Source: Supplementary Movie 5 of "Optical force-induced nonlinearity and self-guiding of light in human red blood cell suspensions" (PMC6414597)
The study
The authors send laser light through suspensions of human red blood cells in isotonic, hypotonic or hypertonic buffer, and use optical tweezers and video microscopy to examine how light acts on the cells in each buffer.

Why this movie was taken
It is the isotonic case in a set of three made with the same laser (960 nm, continuous wave, 100 mW) and a 100x oil immersion objective (NA 1.3); the other two show hypotonic and hypertonic buffer. Washed donor cells in phosphate-buffered saline sit in a droplet between slide and cover slip. In this buffer the paper describes normal cells as biconcave discs, about 8 µm across and 2 µm thick. Single greyscale panel from a CCD camera; no fluorescent marker is described. The dashed green circle is drawn on to mark the position of the laser beam; it is not a signal. No clock or scale bar is visible, and frame timing is not given; many of the file's frames are repeats.

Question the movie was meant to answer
How, if at all, do red blood cells in isotonic buffer respond to the laser beam, and where in the field?

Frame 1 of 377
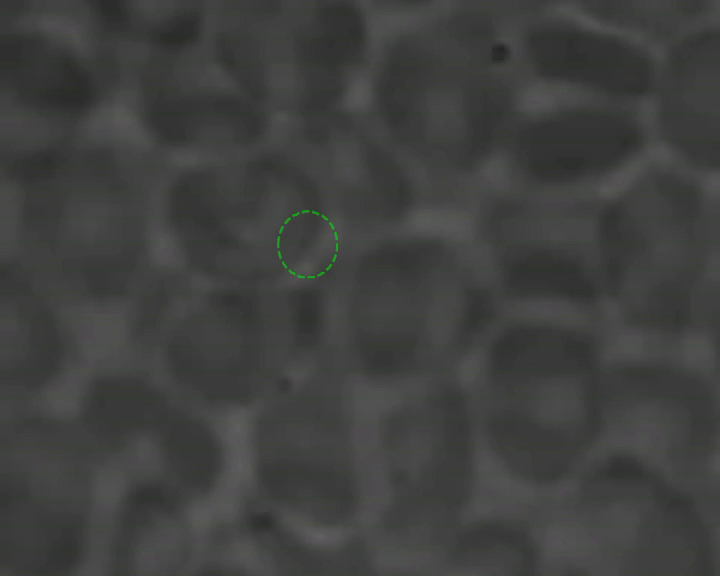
These are human red blood cells in isotonic saline, crowded into a thin layer of buffer. Each is essentially a bag of concentrated haemoglobin with no nucleus, enclosed by a lipid bilayer pinned to an elastic spectrin network. With water in balance across the membrane, surface area exceeds what the volume needs, so the cell rests as a flexible biconcave disc. Haemoglobin raises the cell's refractive index above that of saline, which gives most of the contrast here and also gives the laser its grip: light refracted by the cell transfers momentum, pulling it toward the most intense part of a tightly focused beam and pushing it along the beam. Heating cannot be dismissed, because water itself absorbs in this range: other traps at 975–980 nm warmed their focus by about 1–10 °C per 100 mW (PMC5700206).

At this moment the population looks intact and mostly disc-like. Some cells lie nearly face-on, with a paler centre where the disc is probably thinner, while darker, narrow shapes among them are probably tilted discs or places where two discs overlap and the light crosses haemoglobin twice. The marked beam position falls on the margin of one cell and the buffer gap beside it, with no cell centred there. No gathering around it is evident, so this serves as the baseline, although a single frame cannot show whether the laser is already acting. The test is whether cells move, turn or deform there while distant cells do not.

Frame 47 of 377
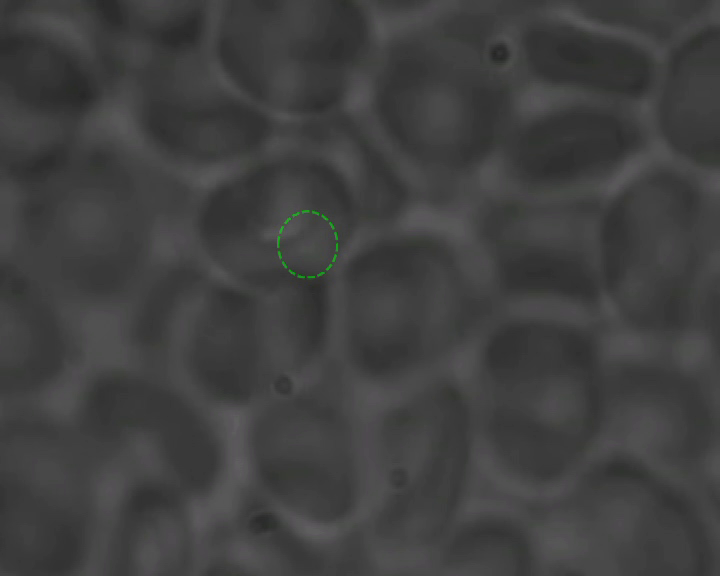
The red cell whose margin lay at the beam has now been drawn into it. It keeps its place for most of the interval, begins to move just before the end, around frame 43, and by frame 47 has shifted toward the beam by roughly a fifth of its width, so the mark falls inside its outline. Change around the beam rises to about six times the level far from it, while distant cells stay at their baseline. That local, directed response fits optical gradient force acting on haemoglobin-rich cytoplasm better than bulk flow, which should carry many cells together.

The cell just below responds too: its far margin retreats beamward by about a tenth of its breadth across a flat disc that it overlaps, and that disc stays put. The darker patch there is probably the overlap, two layers of haemoglobin in the light path, so the patch shrinks as the upper disc slides or tips off its neighbour. On the opposite side, the captured cell begins to cover a pale disc lying between it, the large cell above and a polygonal neighbour.

The captured cell's crescent-shaped inner shading gives way to a more compact pattern with a bright streak beside the beam. Probably the disc is tilting or its flexible membrane is bending as one side is pulled, rather than its volume changing. The late onset may mean the laser had just begun acting, but repeated frames make its speed uncertain.

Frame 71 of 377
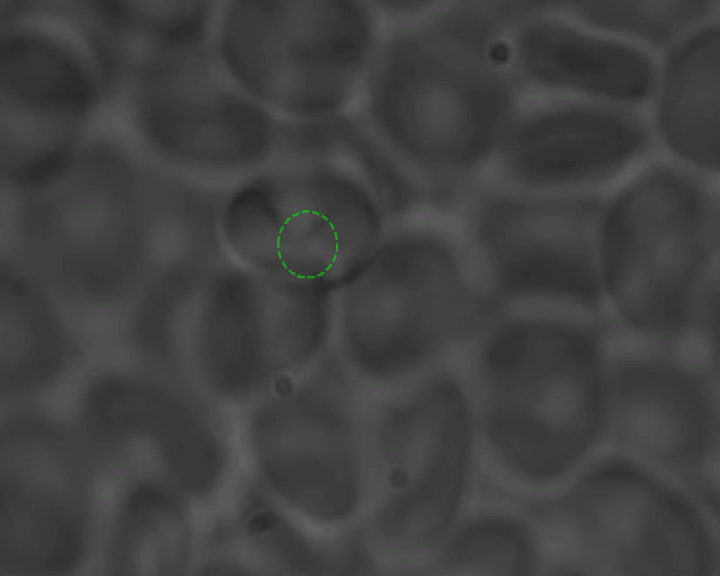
The captured red cell finishes its move into the beam and settles, as expected for a cell reaching the point where optical gradient forces balance. It shifts by nearly another fifth of its width, mostly early in the interval, then stays almost still with the beam just below its centre. Its outline keeps roughly the same width, so the whole cell has been carried in rather than drawn out into a long tongue, and nothing suggests swelling or lysis.

Its interior does rearrange: a dark lobe sharpens on the side away from the direction of travel, and the opposite rim becomes crisp where it overlaps a neighbour. Probably the disc has tilted or folded, lengthening the light path through haemoglobin at the lobe, though a change in height could also sharpen these edges. The overlap suggests that it slid over or under that neighbour, and it also covers part of the pale disc above it, leaving that disc's outer flank as a narrow strip.

Below, the dark overlap patch narrows to a lens and deepens slightly as the upper disc creeps off the flat disc beneath or above it. The creeping cell still spans most of its earlier breadth, so it is not yet on edge; the disc it overlaps does not move. Distant cells stay put, supporting a local optical pull.

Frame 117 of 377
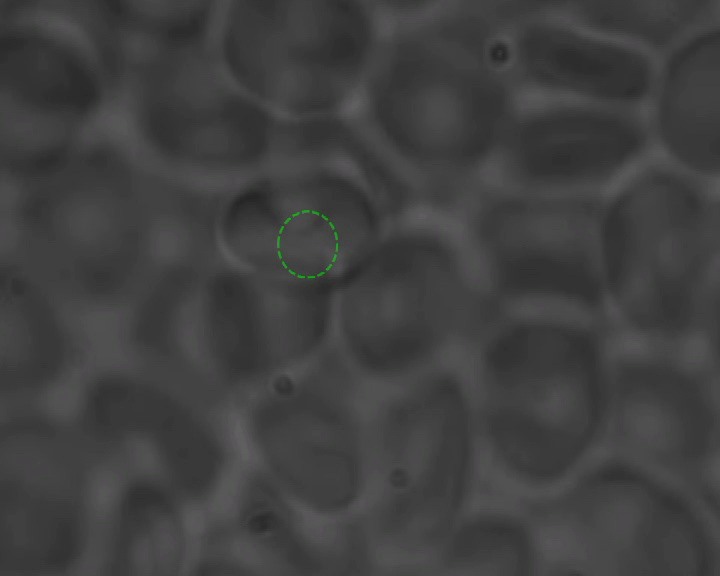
The captured red cell is now held: it stays within the beam and keeps its oval outline, dark lobe and sharp overlapping rim. Restoring optical forces probably balance contact with its neighbours. The persisting lobe suggests that the tilted or folded pose is steady while the light acts, with no sign of haemoglobin loss or progressive swelling. Frame-to-frame change around the beam has fallen back to the level far from it, so this is a real pause.

Under this pause some neighbours creep. The cell just below keeps sliding off the flat disc it overlaps, its far margin retreating by about a twentieth of its breadth, so the dark lens between them narrows and shortens; the flat disc itself stays where it was. The next cell beyond also draws its far end beamward by about a twentieth of its length and gains a faint crease across its middle, perhaps from tilting. The strip of the half-covered disc above the captured cell darkens and narrows slightly.

These moves are gradual, unlike the first capture. Beyond the bright focus the gradient force should be weak, so these cells may be feeling scattered light, contact or slow local flow; the movie cannot separate these. Cells farther away shift by less than a hundredth of a cell width on average, which argues against uniform drift of the whole layer.

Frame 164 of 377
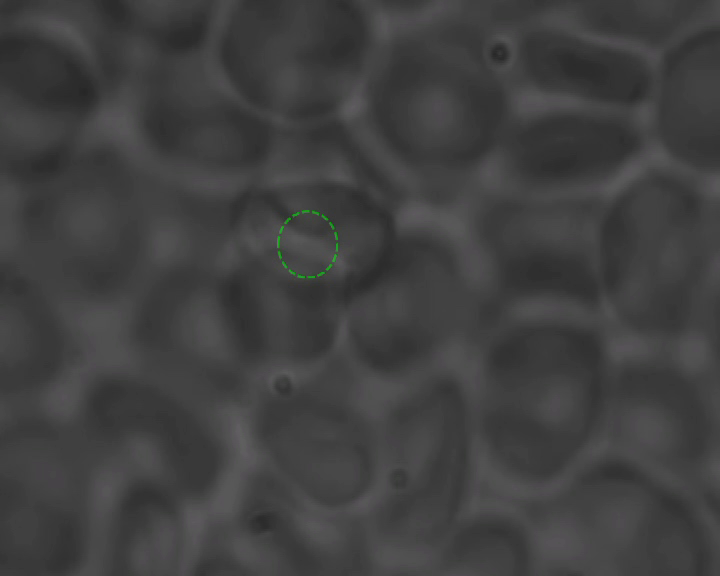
The captured red cell leaves its steady pose and is reoriented within the beam, while its neighbours crowd in beneath and above it. It holds still until about frame 151, then shifts about a tenth of its width away from the side bearing the dark lobe. The lobe fades, and a dark line with a bright streak appears across the beam. Probably the disc is rolling or its fold is moving toward the focus, though an overlapping neighbour's edge could look similar. The earlier pose was therefore only a temporary balance. That fits modelling of single-beam traps, in which a disc lying flat across the beam is unstable and torque turns its plane parallel to the beam (PMC9867239).

The cell just below moves up and sideways, so its upper end now blends with the captured cell's margin. As it goes, its overlap with the stationary flat disc shrinks to a thin dark strip and more of that disc's pale centre is exposed. Perhaps it is entering the trap and displacing the first cell, or being dragged by contact. The half-covered disc above also draws in, its outer flank retreating by about a tenth of a cell width, and the large cell beyond it edges beamward by a little less. Distant cells hardly move, so convergence remains local. Outlines stay closed and cells keep their contrast, giving no sign of lysis.

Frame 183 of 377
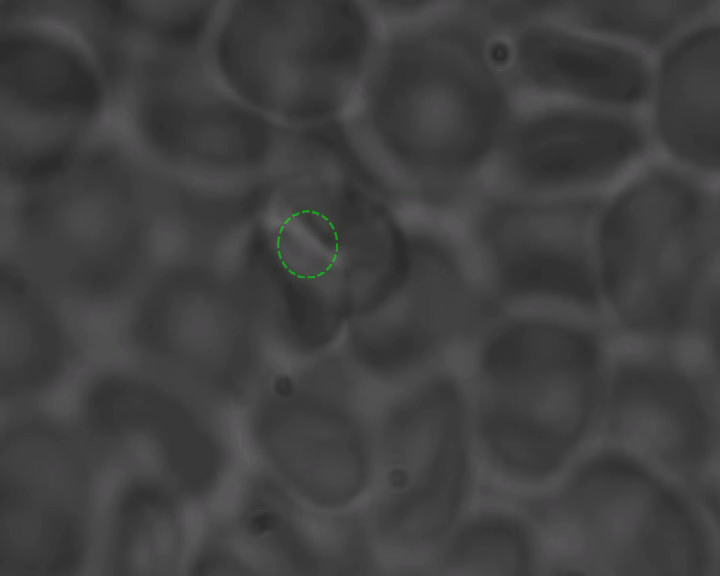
The trap now seems to be holding two red cells, which turn together as they compete for the focus. The bright streak and dark line across the beam swing steadily from about 20° to about 45°. Meanwhile the first captured cell slides sideways and down over its neighbour, by somewhat less than a tenth of its width, leaving the beam nearer its edge. The cell below loses nearly half its visible breadth: its outer flank draws inward while its lower tip stays almost in place, and its body becomes darker and wedge-like.

That cell is probably tipping on edge as its upper part enters the focus, lengthening the light path through haemoglobin, rather than losing volume. Tweezers experiments and models both describe the plane of a trapped disc turning parallel to the beam (PMC9867239). Its departure strips the last overlap from the flat disc beside it, which now shows as a complete ring with a pale centre. That disc's outer margin has not moved, so it was uncovered rather than attracted, although it lies less than a cell width from the trapped pair. This shows how short the trap's reach is.

The streak may mark the contact between two tilted cells, though a fold in the first remains possible. Above, the half-covered disc darkens along its inner flank, as if beginning to tip. Cells farther out hardly move, and neither trapped cell shows clear haemoglobin loss.

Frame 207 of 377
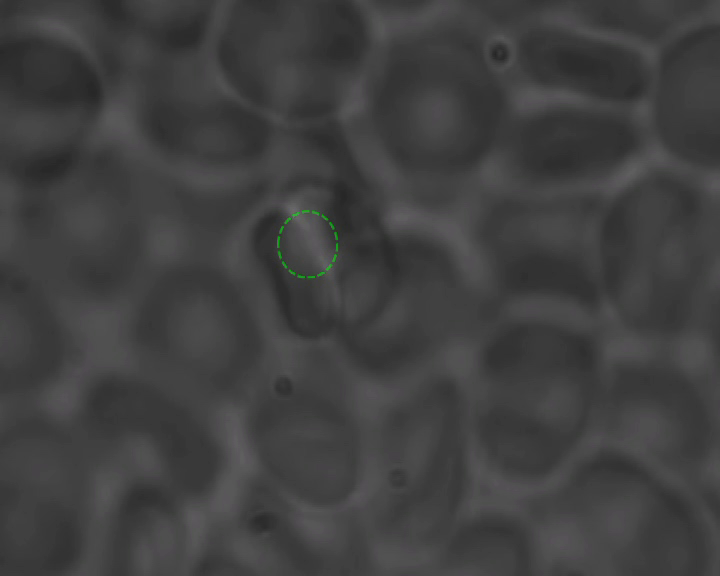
The lower of the two trapped red cells settles into a steeply tilted, nearly edge-on pose, and the trap aligns the pair side by side. The lower cell's blurred wedge becomes a smooth, round-ended rod with a crisp dark rim. Its lower tip rises by about a twentieth of its length, so the cell is being drawn further into the focus. The bright streak keeps rotating, to about 65°, until it lies almost along the rod, and stays bright. This strengthens the view that it marks the contact between two tilted cells rather than a fold in the first.

The first cell is now a narrower, crescent-like body along the rod's flank, probably turning on edge too. Washed cells lack the plasma proteins that drive rouleaux (PMC5554189), so optical torque and crowding explain this pairing better than adhesion.

The pale disc that was half covered above the pair is also being recruited: its outer flank draws toward the bundle and its body condenses into a dark diagonal band reaching up beneath the large upper cell, probably because it is tipping. The flat disc left behind by the rod stays in place beside the trap, as do distant cells. The closed, dark outlines give no sign of lysis.

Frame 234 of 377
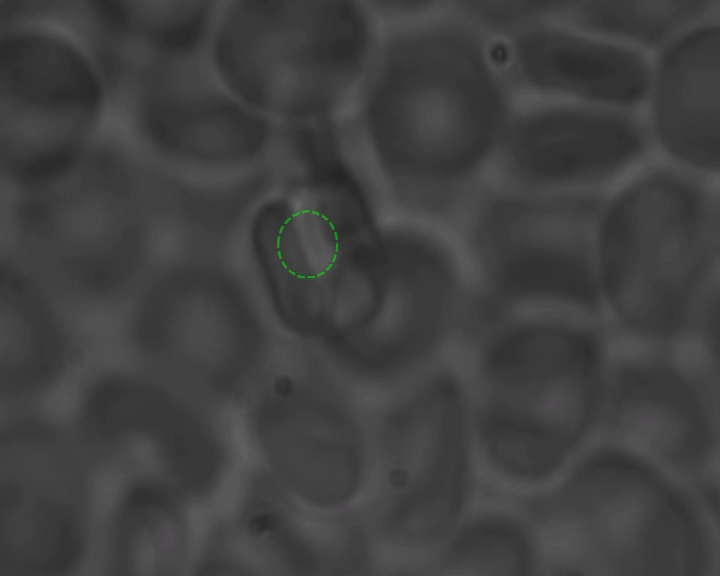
The trap is packing its red cells into a tighter, side-by-side bundle, and recruitment continues gradually. The rod-like cell hardly changes position, suggesting that it is near a stable edge-on pose. Its crescent-shaped partner draws inward, its outer rim advancing by roughly a quarter of the rod's width, until their lower ends overlap. The bright streak persists and resolves into fine parallel lines along the rod. These lines fit closely apposed, steeply tilted membranes, though refraction through overlapping cells could also produce them.

Above the pair, the third disc is tipping into place. Its dark outer flank moves steadily toward the bundle, widening the pale gap to the polygonal neighbour, and its band darkens and thickens between the pair and the large upper cell. Because that flank can be followed back to the pale disc that lay beside the first captured cell from the start, this is a separate cell and not part of the crescent, although overlap hides where the two meet. Its slow approach, after tens of frames beside the trap, suggests that it was held off by the cells already in the focus or lay at a different height.

The broad cell beside the pair draws its outer margin in slightly, beneath or over the crescent. Distant cells remain nearly still, and the bundled cells keep dark, closed rims without evident haemoglobin loss.

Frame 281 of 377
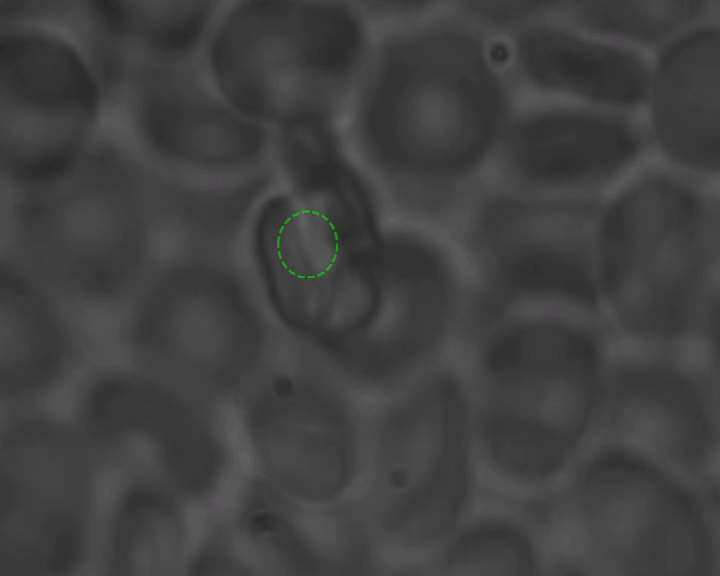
The trap holds its red-cell bundle in a near-steady pose while the third cell above it is drawn in and reshaped. The rod-like cell barely moves, though the lines across the beam turn slightly more upright and lose contrast, so the pair is still making small rotations against optical and contact forces. Its partner keeps its place, and its rounded lower end becomes crisper.

The third cell's dark band beneath the large upper cell broadens and gains paired dark edges around a paler oblique centre. A fine pale line also separates along the bundle's upper flank. These fit a disc that is tipping or folding as it is pressed between the pair and the large cell, since a bent or tilted biconcave disc has two thick rims on either side of a thin middle. The large upper cell follows, creeping toward the bundle by several hundredths of its width.

Distant cells show no shared drift over this interval: their average displacement is less than a hundredth of a cell width, with small shifts in no common direction. Slow motion near the trap is therefore a local response, whether to light, to contact or to flow between cells. Closed rims and retained contrast still give no sign of lysis.

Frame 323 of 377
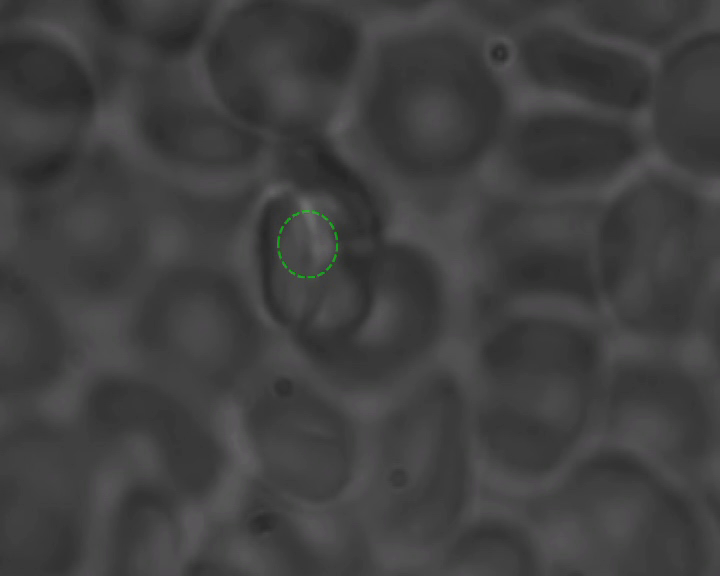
The trap keeps packing its bundle, and the third cell now lies along it. Its mottled body, with the paler oblique centre, turns gradually into a smooth, dark, curved band running from beneath the large upper cell down the bundle's flank. A pale gap opens between its lower end and the broad neighbour. The disc is probably now on edge and bending around the pair, as a flexible cell with spare membrane can, although overlap still hides where it ends.

The rod-like cell and its partner stay in the focus, making only small adjustments. Their crossing rims sharpen at the lower end and the bright streak over the beam intensifies, as expected if their apposed membranes are rotating slightly, though a change in height could contribute. The broad cell slides further under or over the pair, its outer margin moving inward by roughly a tenth of its width, and the large upper cell advances again by a smaller amount. Distant cells show no comparable shift, so recruitment remains local, with rims closed and no evident haemoglobin loss.

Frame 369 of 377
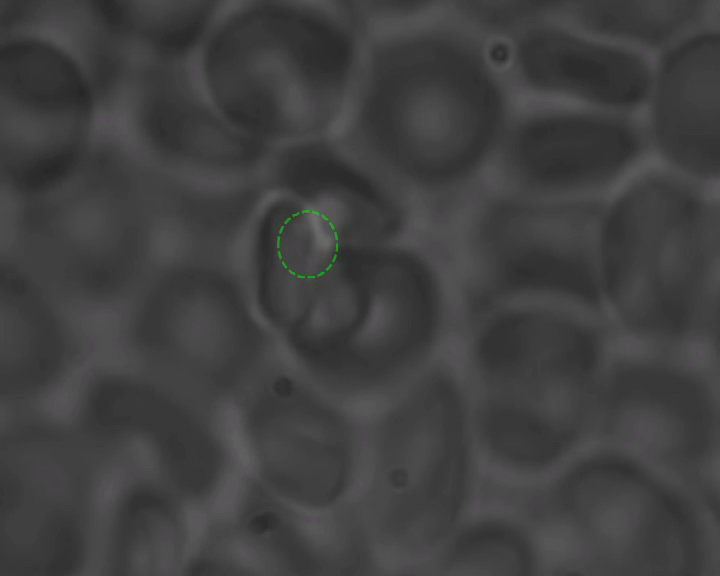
The third red cell pivots within the crowded trap instead of staying wrapped around the pair. Its curved band gradually becomes a shorter, thicker wedge: the end near the large upper cell rounds off, while the other end swings outward from the bundle's flank. A pale gap now separates it from the large upper cell, so its whole outline is free at last. The wrapped pose was therefore temporary, probably because the two cells already in the focus leave this one only a weaker hold at its edge, where contact can turn it.

The broad cell fills some of the vacated space, its upper rim flattening and reaching toward the beam. The rod and its partner hold position; the bright streak keeps its angle but brightens and broadens into a small wedge, consistent with their contact opening or overlapping differently, or with a change in height. The large upper cell's interior becomes hook-shaped, probably through tilting or bending, and its lower margin advances by about a twentieth of its width, well above the movement of distant cells. It is therefore also responding, if only slowly and perhaps through contact. With rims still closed and contrast retained, the isotonic response remains local capture, reorientation and packing, without visible lysis.

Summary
Human red cells in isotonic saline are flexible, haemoglobin-filled discs with more membrane than their volume requires, so they can tilt and bend without swelling. Their refractive index exceeds the buffer's, which lets a focused beam pull them inward.

At frame 1 the beam mark lay on one cell's margin. Nothing near it moved more than distant cells until about frame 43, when that cell was drawn in; by frame 62 it had settled, and it stayed nearly steady to about frame 151. Meanwhile the cell below crept off a flat disc that it overlapped. From about frame 155 the first cell was displaced and turned as this second cell entered, leaving the flat disc fully uncovered and in place by frame 183. By frame 207 the second cell was rod-like, probably nearly edge-on, and by frame 234 the two were packed side by side. A third cell, present from the start as a pale disc beside the first, tipped in mainly between frames 155 and 234, curved along the pair at frame 323 and pivoted outward into a wedge by frame 369. A broad neighbour and a large upper cell also crept inward. Distant cells showed no shared drift, and no lysis was evident. The last frames of the file are blank.

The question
In isotonic buffer, red cells near the beam are drawn in, reoriented and packed into a small bundle; distant cells are largely unaffected. Frames 43–62 show first capture, 155–234 the turning, pairing and third recruitment, and 281–369 the continuing rearrangement. The response clearly falls off within one or two cell widths, since a flat disc beside the trap stayed put throughout.

The movie answers the mechanism only partly. Local, beamward motion favours optical gradient forces, but contact and scattered light may contribute. Heating may too: other traps at 975–980 nm warmed by about 1–10 °C per 100 mW (PMC5700206). No laser-off period is identified, though the quiet opening may be one; frame timing is uncertain, and overlap obscures tilt. In the companion hypotonic movie, two rounder cells reach the beam by about frame 94 and then change little, with a similar bright line where they meet, which supports reading the streak here as a contact. In the hypertonic one, rough-edged cells gather and rearrange repeatedly. One recording of each cannot rank the buffers.

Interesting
First, the trapped cells align side by side although washing should have removed the plasma proteins that promote rouleaux (frames 207–281). Optical torque and crowding probably suffice, since a single beam is expected to turn a disc's plane parallel to itself (PMC9867239), but brief adhesion is possible; my confidence is moderate. Switching the laser off and watching whether the pair separates, with and without added fibrinogen or dextran, would test this.

Second, two elongated cells far from the beam stay close and roughly parallel throughout. Tilted pairing may therefore also arise from confinement in the crowded layer, without light. The persistence is clear, the cause uncertain. Laser-free controls across cell densities and chamber depths would help.

Third, the order of capture did not follow closeness alone. The overlapped flat disc was never taken, while its partner and the disc above, which were both next to the first captured cell, were. Poses were also temporary: the first cell's dark lobe is lost by frame 183, and the third cell's curved pose gives way to a wedge by frame 369. Height in the layer and contact with cells already trapped may decide who enters and how they lie. I am fairly sure of the rearrangements but not of their cause. Trapping one, two or three isolated cells at known heights while imaging their three-dimensional shape by quantitative phase tomography could separate these effects.

